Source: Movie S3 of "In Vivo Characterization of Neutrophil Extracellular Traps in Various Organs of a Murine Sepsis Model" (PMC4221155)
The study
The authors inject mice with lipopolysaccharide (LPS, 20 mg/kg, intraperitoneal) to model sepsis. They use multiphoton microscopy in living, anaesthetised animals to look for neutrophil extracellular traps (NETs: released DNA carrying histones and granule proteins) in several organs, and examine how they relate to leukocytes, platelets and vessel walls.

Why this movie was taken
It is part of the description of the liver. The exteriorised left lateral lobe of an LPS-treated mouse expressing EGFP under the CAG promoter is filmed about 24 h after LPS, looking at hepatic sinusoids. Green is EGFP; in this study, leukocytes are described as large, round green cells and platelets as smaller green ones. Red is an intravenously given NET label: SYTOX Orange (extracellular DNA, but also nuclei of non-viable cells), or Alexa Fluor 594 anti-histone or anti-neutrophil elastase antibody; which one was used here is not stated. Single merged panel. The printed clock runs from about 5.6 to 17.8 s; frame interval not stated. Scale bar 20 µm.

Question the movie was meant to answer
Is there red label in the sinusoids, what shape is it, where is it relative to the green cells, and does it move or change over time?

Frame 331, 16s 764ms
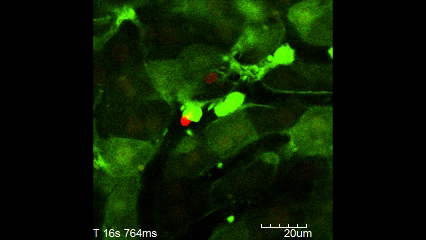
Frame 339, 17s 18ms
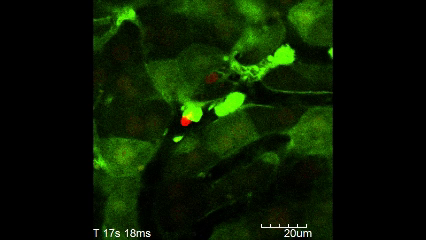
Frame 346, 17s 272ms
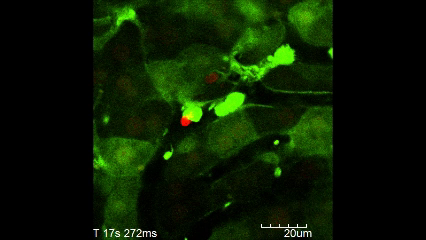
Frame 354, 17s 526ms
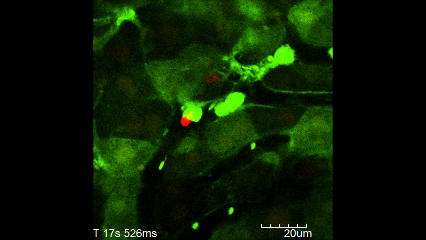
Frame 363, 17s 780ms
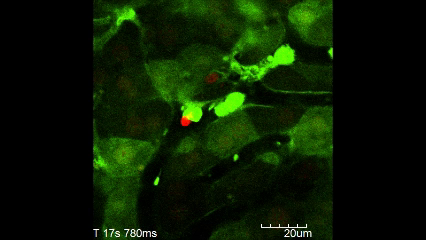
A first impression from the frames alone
A passing platelet-sized body becomes teardrop-shaped, then trails a thin process. Seen: the body lies about 5 µm from the label at frame 331, is teardrop-shaped with its point upstream at 339, carries a curved thin tail a few µm long at 346-352, and still has a shorter or finer one at 354 and 363. The tail always points upstream. Scan distortion is an unlikely cause: scans are 0.254 s apart, and if each occupies most of that interval over a field of about 105 µm, a 4 µm feature takes about 10 ms to scan. A body at 35 µm/s then moves only about 0.35 µm. Inference: a membrane tether or process drawn out as the body left a brief contact, a proplatelet-like or activated platelet, or a leukocyte or megakaryocyte fragment. If it began as a pulled tether, the body may have touched something near the lodged leukocyte, which would qualify the idea that passing bodies ignore this site. The contact itself is not seen.

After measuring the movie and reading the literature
A tailed platelet-sized body drifts through liver blood
In the liver of one septic mouse, one platelet-sized green body trails a real thin tail a few micrometres long for half a second; how the tail arose is not filmed, and one very similar body appears in a gut vessel of the same study.

What cannot be tested comes first. The files hold no platelet marker, no filmed contact, no view of this body upstream of the leukocyte, and no untreated animal. So the shape can be confirmed and its cause cannot.

Most green bodies passing through this septic liver sinusoid are compact discs or ovals about 2-3 µm across. One body, in the last second, is different. It appears about 5 µm from the red label, is pointed on its upstream side at frame 339, and in three of its five scans (346, 354, 362) trails a thin process whose tip lies 5.0-5.5 µm from the body centre. It moves at 20-34 µm/s, with the tail within 1-12° of the path just travelled.

The tail is very probably real. It is the same in every encoded copy of each scan, and skew during scanning is under 0.4 µm. Positions vacated by other bodies keep almost no residue (93 positions, mean 0.8 grey levels). One reading goes the other way: at 354 the body's previous position reads 12, exceeded by 2 of the 93. At 346 and 362 it reads about zero. My tail metric is also imperfect: one blurred detection at frame 126 scores as long as a tailed scan.

The first reader proposed a tether pulled near the leukocyte. The two scans before the body appears are shifted in focus, and its signal then runs 4.7k, 9.7k, 13.0k, 7.4k, 7.7k, so plane or orientation is changing. A point followed by a tail could be drawing-out, or a fixed tail turning into view. The tail dims but does not measurably shorten, and it is not attached to anything while seen.

One of five other movies contains a similar body: a cecal venule in S5, frames 799-803, with a curved tail about 4 µm long, in a single scan. Two examples do not give a frequency, but the second shows that this shape does not require this sinusoid. I found it by eye after my detector missed it, so the negative movies count for little.

I lean towards a platelet-like fragment with a cytoplasm-filled process, because the tail is bright. That is inference from a saturated body whose signal at 346 is near the 95th percentile for the movie.

The paper does not mention it in the text searched, and Figure 2 shows this field about 9 s earlier. The nearest opened study shows rear platelet tethers in liver sinusoids after antibody and in inflamed lungs. What remains new is one unmarked example of a tail carried along in flow.

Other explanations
1. Remnant of a tether pulled at a brief contact near the lodged leukocyte (about 30%). For: first seen about 5 µm from the label, point then tail, tail upstream; rear platelet tethers are documented in liver sinusoids (after antibody) and in LPS lungs (PMC13385270). Against: 0 contacts or pauses seen; moves at 20-34 µm/s; no measured shortening; in that paper the rear tether stays on the wall or leukocyte while the body leaves; a similar body in S5. 2. Leukocyte or other cell fragment with a tail (about 20%). For: EGFP is ubiquitous; the 346 signal is large. Against: core within the range of the other small bodies; no lineage label either way. 3. Overlapping bodies, scan or codec artefact (about 5%). For: residue of 12 grey levels at the prior position at 354. Against: no such residue at 346 and 362; same trailing process in 3 scans; a 4 µm feature shifts under 0.4 µm during its own scan at these speeds.

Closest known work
Nearest, opened by passages: PMC13385270: platelets draw rear tethers up to 30 µm in mouse liver sinusoids after anti-integrin antibody, and the body detaches, in one antibody experiment within about 5 min; tethers also in LPS-treated lungs and in smears from septic patients. Same: liver sinusoid, rear process, body leaving, inflammation. Different: marker-defined, tether stays behind; here a short tail travels with an unmarked body. Left as new: only an unmarked example of a tail carried in flow in an endotoxin-treated liver. PMC3667798 (opened by passages): proplatelets from mouse blood over VWF in a flow chamber, proposed to exist at low concentration in blood. PMC10897202 (opened by passages): large vesicles and NETs in LPS liver sinusoids; no tailed flowing body in the passages read. Not opened, abstract openings only: PMC8230032 and PMC4928115 (neutrophil tethers and slings), PMC7614665 (beads-on-a-string preplatelets).

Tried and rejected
Codec ghost: unlikely (93 vacated positions; tail constant across encoded frames), with the 354 value of 12 as the one reading against. Scan skew: too small. Frame averaging: no comparable trails on other moving bodies. General elongation: rejected, although spindles and commas exist at frames 187 and 293. Tail retraction: no shortening measured. Upstream shape: not testable. S4 candidates at frames 42, 73, 202: not convincing among packed platelets. Automatic detector in other movies: failed its positive control in S5, so not used as evidence of absence.

